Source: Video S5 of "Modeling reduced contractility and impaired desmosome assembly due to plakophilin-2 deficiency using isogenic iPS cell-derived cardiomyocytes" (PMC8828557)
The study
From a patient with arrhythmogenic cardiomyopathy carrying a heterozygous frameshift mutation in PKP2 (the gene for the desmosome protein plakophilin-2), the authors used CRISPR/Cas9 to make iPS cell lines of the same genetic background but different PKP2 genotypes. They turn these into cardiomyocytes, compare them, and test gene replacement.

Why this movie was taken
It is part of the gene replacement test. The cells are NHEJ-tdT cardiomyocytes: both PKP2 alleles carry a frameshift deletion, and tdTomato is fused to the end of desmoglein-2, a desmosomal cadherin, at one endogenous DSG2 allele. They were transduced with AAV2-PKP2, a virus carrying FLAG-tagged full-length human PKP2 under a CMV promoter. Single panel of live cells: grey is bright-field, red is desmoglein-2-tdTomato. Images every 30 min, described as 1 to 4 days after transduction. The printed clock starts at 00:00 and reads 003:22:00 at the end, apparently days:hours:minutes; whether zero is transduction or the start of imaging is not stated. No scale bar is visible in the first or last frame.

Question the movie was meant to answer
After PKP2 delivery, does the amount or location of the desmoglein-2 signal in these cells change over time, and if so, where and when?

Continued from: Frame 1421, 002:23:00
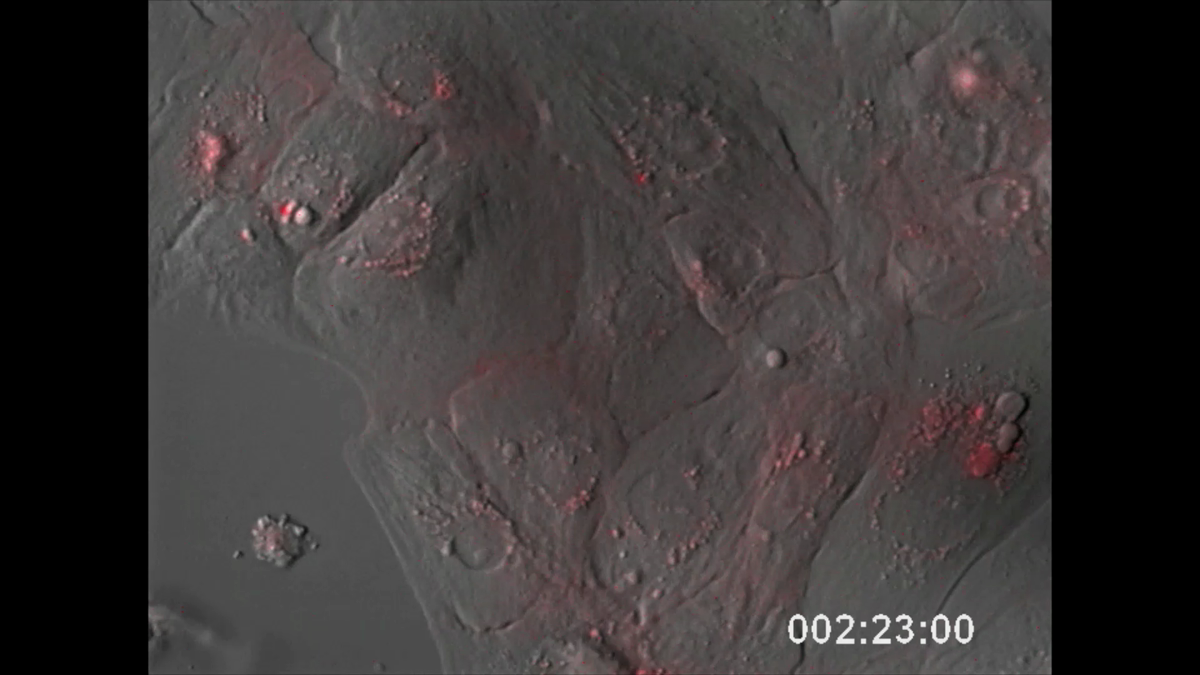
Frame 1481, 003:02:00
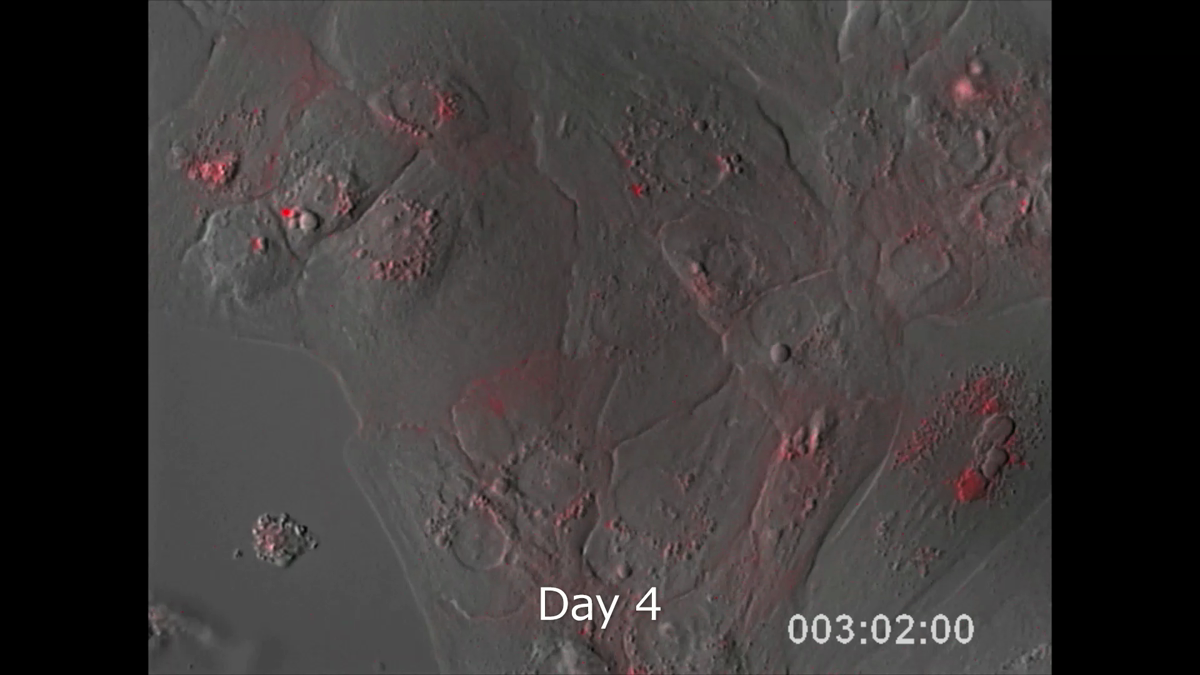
Desmoglein-2 is rearranging within the contact between the large cell and the left central cell, from a beaded edge into a patch. In the sharp frame at clock 003:00:00 the arc carries two bright foci; by 01:00–02:00 the signal has spread inward into a fan-shaped patch around one focus, with fine streaks. This fits cadherin clustering where membranes overlap, perhaps held by new plakophilin-2, with the overlap itself widening; an intracellular pool is still possible. A faint tdTomato trace also sharpens along the left flank of the right-hand central cell, although part of that gain may be better focus after the hazy 23:00 frame.

Neighbouring borders show how local this is. The large cell's right-hand margin and the groove between the lower central cells sharpen into ridges with little tdTomato, probably from thickening or contraction. The small cell at the free edge draws in and thickens from about 01:00, again without a labelled border. Granules around the nuclei persist, so much of the visible signal remains intracellular.

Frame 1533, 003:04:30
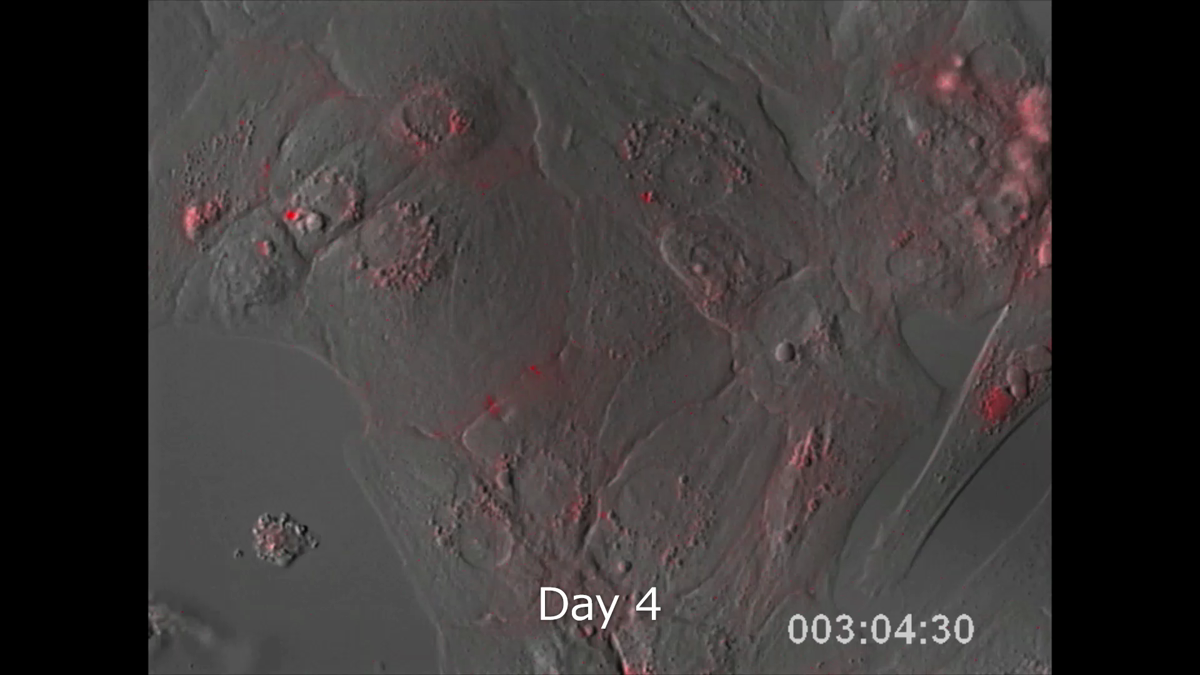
Desmoglein-2 is now condensing along the contact between the large cell and the left central cell. The broad tdTomato patch is still fan-shaped at 03:00–03:30, shrinks by 04:00, and by 04:30 has become two bright foci with a faint streak along the border between them. Cadherin clusters, perhaps crosslinked by new plakophilin-2, may be gathering as the membrane overlap narrows. Narrowing alone would also concentrate signal, and the 16:00 arc did not last, so stability remains to be shown.

The vacuolated cell, by contrast, abandons its neighbours. Bare ground opens by 03:00, and by 03:30–04:00 the cell has pulled into a taut spindle, probably by actomyosin contraction exceeding its adhesion. Its granules crowd inward with it, again fitting a lysosomal store. The sheet's newly exposed concave edge carries little desmoglein-2.

From 02:30, bright, blurred, rounded bodies come in at the right edge. They look like blebs or debris from a dying cell, possibly autofluorescent, so this increase is not evidence of junction assembly.

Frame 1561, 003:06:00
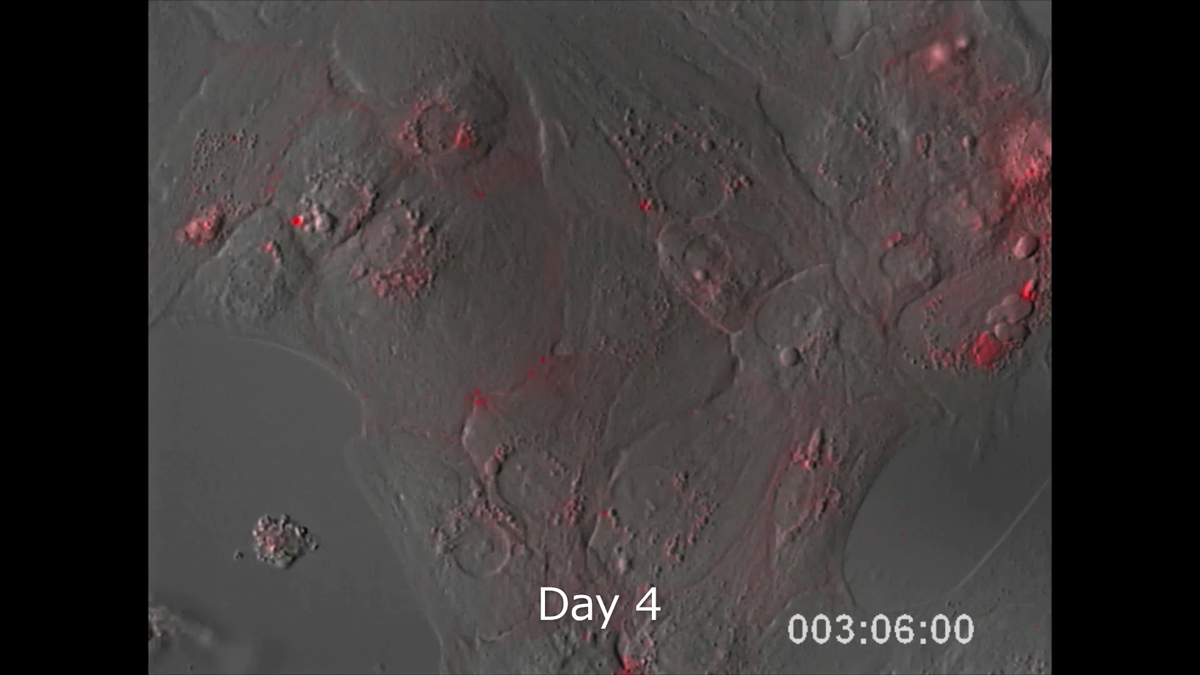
The vacuolated cell rejoins the sheet, so its departure was temporary. Its taut spindle relaxes by 05:00 as the cell spreads upward, and by 05:30 it has covered the gap. By 06:00 it lies broadly against its neighbours, its lower ground left bare. Detachment of the stretched tail, followed by actin-driven spreading, could explain this. Its granules fan out again and its new border has no continuous tdTomato line, so contact has once more formed without visible desmoglein-2 assembly.

At the contact between the large cell and the left central cell, by contrast, desmoglein-2 holds its place. The brighter focus stays where the border bends and is as bright or brighter at 05:30–06:00 than at 04:30, while a faint streak along the border links it to a smaller pair of spots; haze remains around them. Two clusters lasting through the interval fit cadherin retained at apposed membranes, possibly by new plakophilin-2, although an overlap would look similar. A faint trace also returns along the large cell's right-hand margin.

At the right edge, the rounded bodies give way to one mass that becomes granular by 06:00, so a blebbing cell settling down is now as plausible as debris.

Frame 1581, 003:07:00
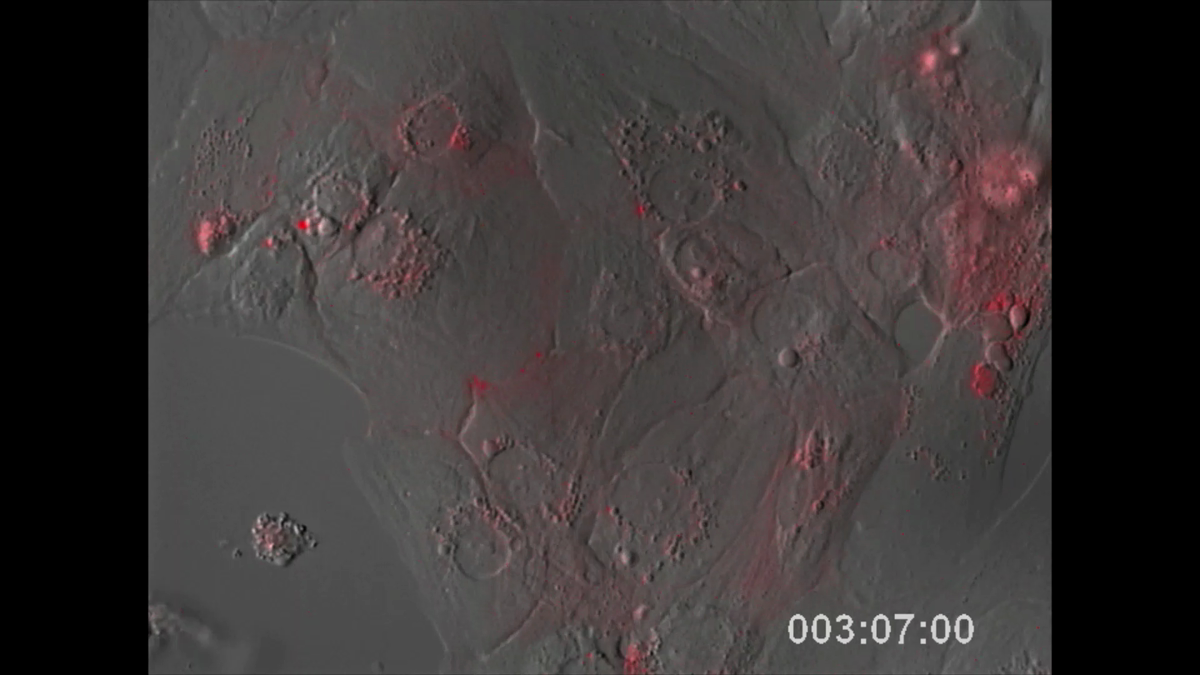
At the right, the signal-rich cells move while their contacts give way again. By 06:30 the vacuolated cell has shifted its granules downward and outward, and by 07:00 it is spreading over the ground left bare at 06:00. Behind it a smooth oval gap opens against its neighbours, crossed at one side by taut strands, probably retraction fibres or remaining adhesions under actomyosin tension. No continuous desmoglein-2 line marks the gap's rim, so this contact lasted only about an hour.

The mass at the right edge sends a streaked, fan-like sheet inward at 06:30 that becomes a broad granular area by 07:00. This favours a living, spreading cell over debris, but the blurred round body above it remains. The local rise in signal reflects arrival and spreading, with autofluorescence still possible.

At the contact between the large cell and the left central cell, desmoglein-2 stays as one focus, small spots and a haze. Fine streaks along the right-hand central cell look clearer, perhaps cadherin held in overlapping membranes, though sharper focus could contribute.

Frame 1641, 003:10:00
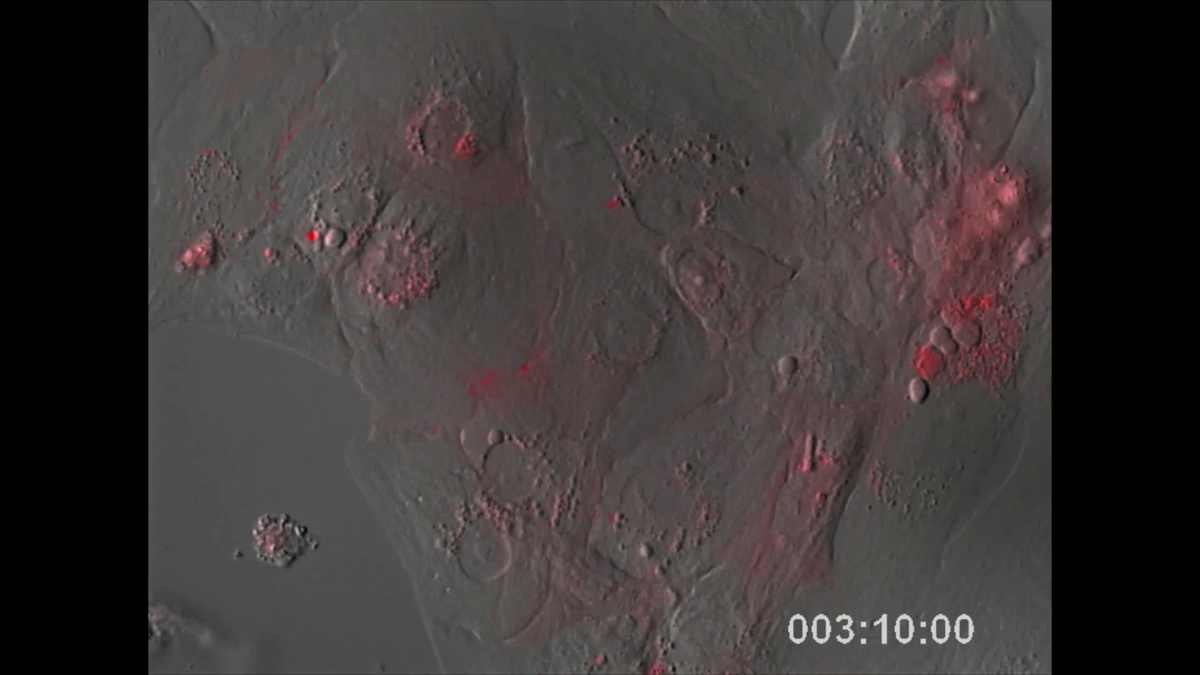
Desmoglein-2 condenses along the upper-left border between the left-hand cell and its oval neighbour, where it earlier lay as a diffuse band with a few puncta. Beads become clear on this border from about 08:00, a thin trace joins them at 09:00, and both persist to 10:00 while the broad haze beside the border has thinned. Its narrow course fits cadherin gathering into clusters held at apposed membranes, perhaps by new plakophilin-2, so existing cadherin may be collecting rather than only new cadherin arriving. Narrowing of a membrane overlap could look the same, and its durability is untested.

The contact between the large cell and the left central cell stays labelled but not resolved: as its bright-field ridge flattens by 10:00, the foci spread into a streaked patch, probably as the overlap changes or tension eases.

At the right, the oval gap shrinks and is closed by 09:00, after its strands merge into one taut strand that then disappears. The vacuolated cell probably spread back across it by protrusion. Its vacuoles and bright granules swing toward the closed gap, moving as cell contents, while no continuous desmoglein-2 line marks the renewed contact.

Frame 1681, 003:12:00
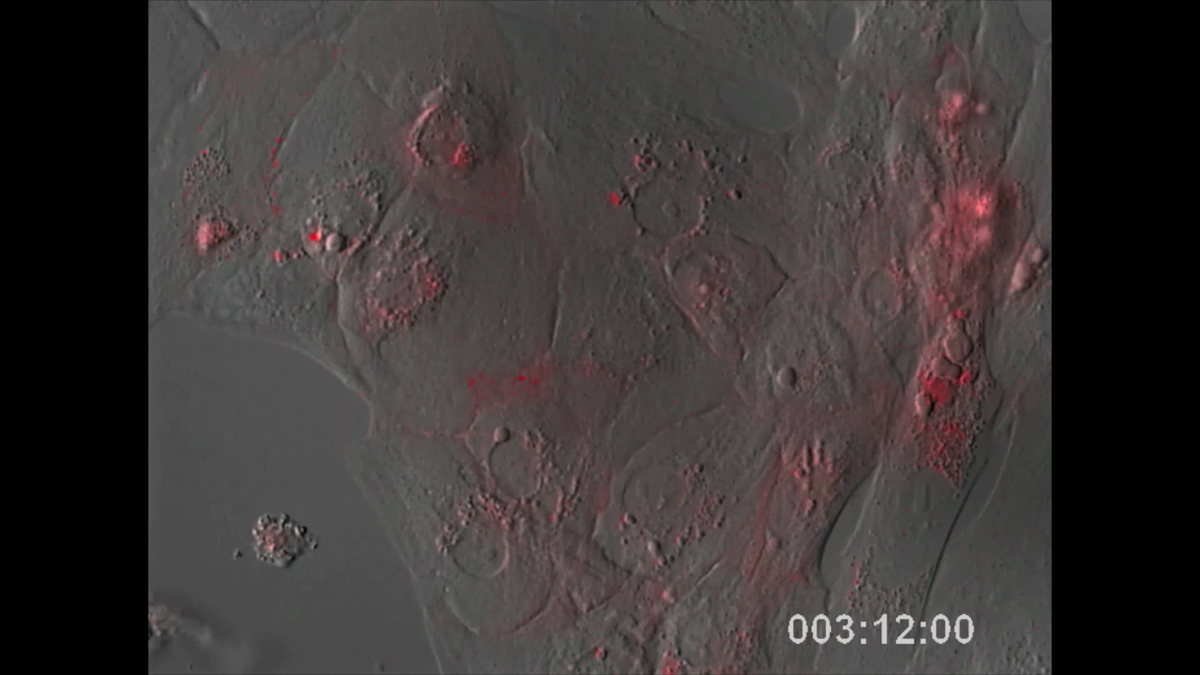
Desmoglein-2 stays at the upper-left border, so this junction-like signal has now lasted about four hours. The tdTomato trace strengthens into a more continuous line at 10:30–11:00, then breaks into discrete beads along the same border by 12:00. That fits cadherin clusters held at apposed membranes, possibly by new plakophilin-2, although slight focus changes could also alter their continuity.

At the contact between the large cell and the left central cell, desmoglein-2 splits into several small foci scattered through the patch at 10:30–11:00. One of them dominates at 11:30, and by 12:00 they lie in a flatter band. The foci stay equally bright throughout, so retention here is local and the clusters move rather than dissolve, or the overlap shifts beneath them. The large cell's right-hand margin sharpens into a ridge with little tdTomato, probably from thickening or tension.

At the right, the vacuolated cell draws in sideways and lengthens, most clearly from 11:30. Its vacuoles line up and its granules pack into a narrow column, probably through actomyosin contraction. Crowding therefore concentrates an existing store, and its flanks show no continuous desmoglein-2 line.

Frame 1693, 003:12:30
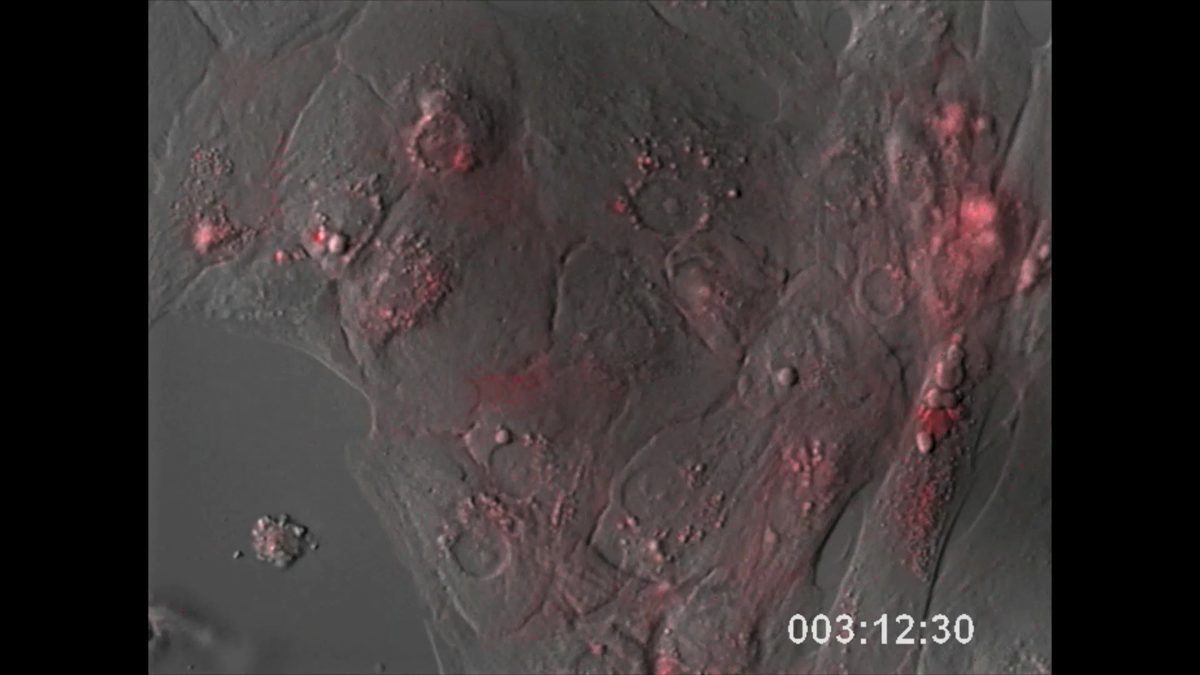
The vacuolated cell keeps lengthening, and its contents are drawn out with it. Its vacuoles line up more tightly, while the granules below them, a short, broad group at 12:00, now extend as a tapering column well into the smooth region beneath. Actomyosin squeezing from the sides together with forward protrusion could drive this, although organelles flowing into an already spread lamella would look similar. The tdTomato store has therefore been redistributed rather than newly made, and the flanks still carry no continuous desmoglein-2 line.

At the upper-left border, the desmoglein-2 beads soften into short, faint streaks, and at the contact between the large cell and the left central cell the small foci merge into a hazier patch. Puncta blur across the field while many cell edges sharpen into ridges, so a focal shift probably explains much of this. Signal remains at both sites, but this interval neither supports nor refutes further junction assembly.

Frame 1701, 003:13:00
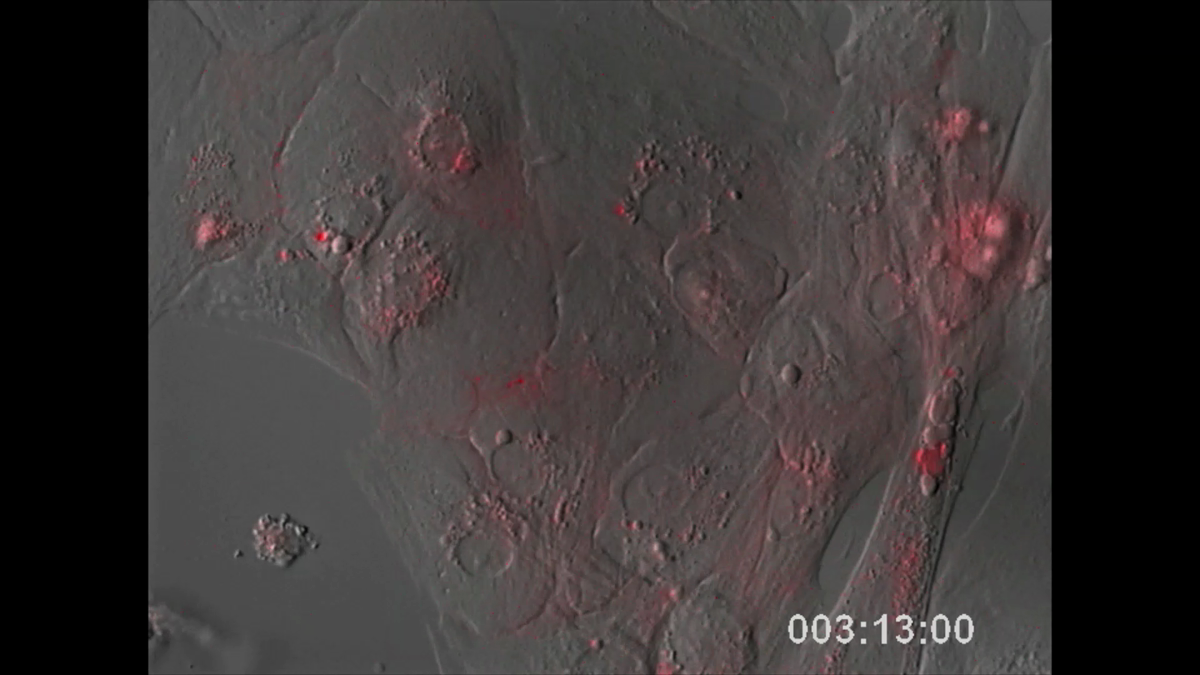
The vacuolated cell is hauling its contents forward. Its vacuole chain and the bright tdTomato patch among them move down the narrowed cell body, while the granules ahead travel farther and open a gap behind them. Both shift together with the cell, so this looks like whole-cell migration, with actomyosin contraction at the rear probably pushing cytoplasm into the extended front. That favours forward streaming over simple sideways squeezing. Its flanks still show no continuous desmoglein-2 line.

Desmoglein-2 reappears crisply at both sites that had blurred. The upper-left border again carries a beaded tdTomato trace that follows the curved edge, and the contact between the large cell and the left central cell shows a compact focus with a short, thin line beside it. Such quick recovery, as puncta sharpen across the field, supports my focus explanation for 12:30. It also suggests that cadherin stayed at these contacts throughout, possibly held by new plakophilin-2, rather than dispersing and reassembling.

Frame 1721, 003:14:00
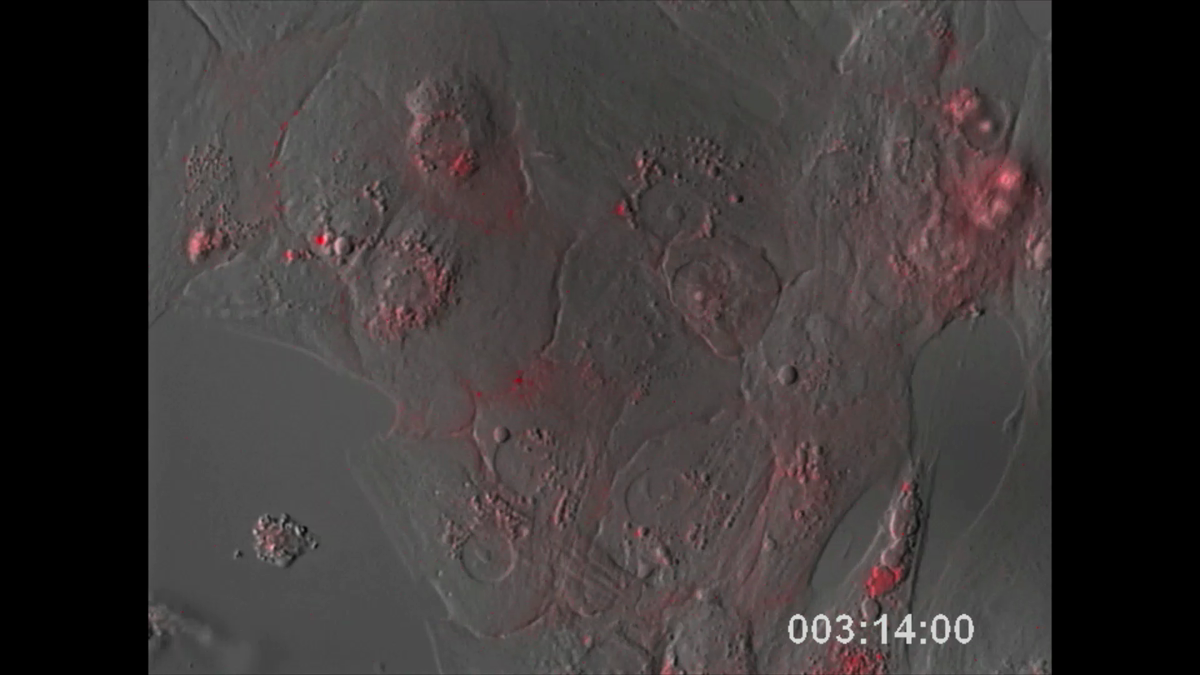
The vacuolated cell breaks away from the signal-rich cell above it, probably because its forward pull exceeds what their contact can hold. At 13:30 a narrow, taut tail still joins them and the lower part of the signal-rich cell is drawn into a wedge. By 14:00 the tail has let go: the vacuole chain and granules have moved farther down, the wedge has recoiled into a blunt, ragged margin, and bare ground lies between. So this attachment bore real load before failing within half an hour. It showed no continuous desmoglein-2 line, so N-cadherin or lingering membrane continuity may have carried it; whether desmosomes would have held is a guess.

At the upper-left border, desmoglein-2 stays beaded, now about six hours after it became clear, which strengthens the case for cadherin retained there, possibly by new plakophilin-2. Between the large cell and the left central cell, the broad patch at 13:30 resolves into two small foci, so that pool still rearranges.

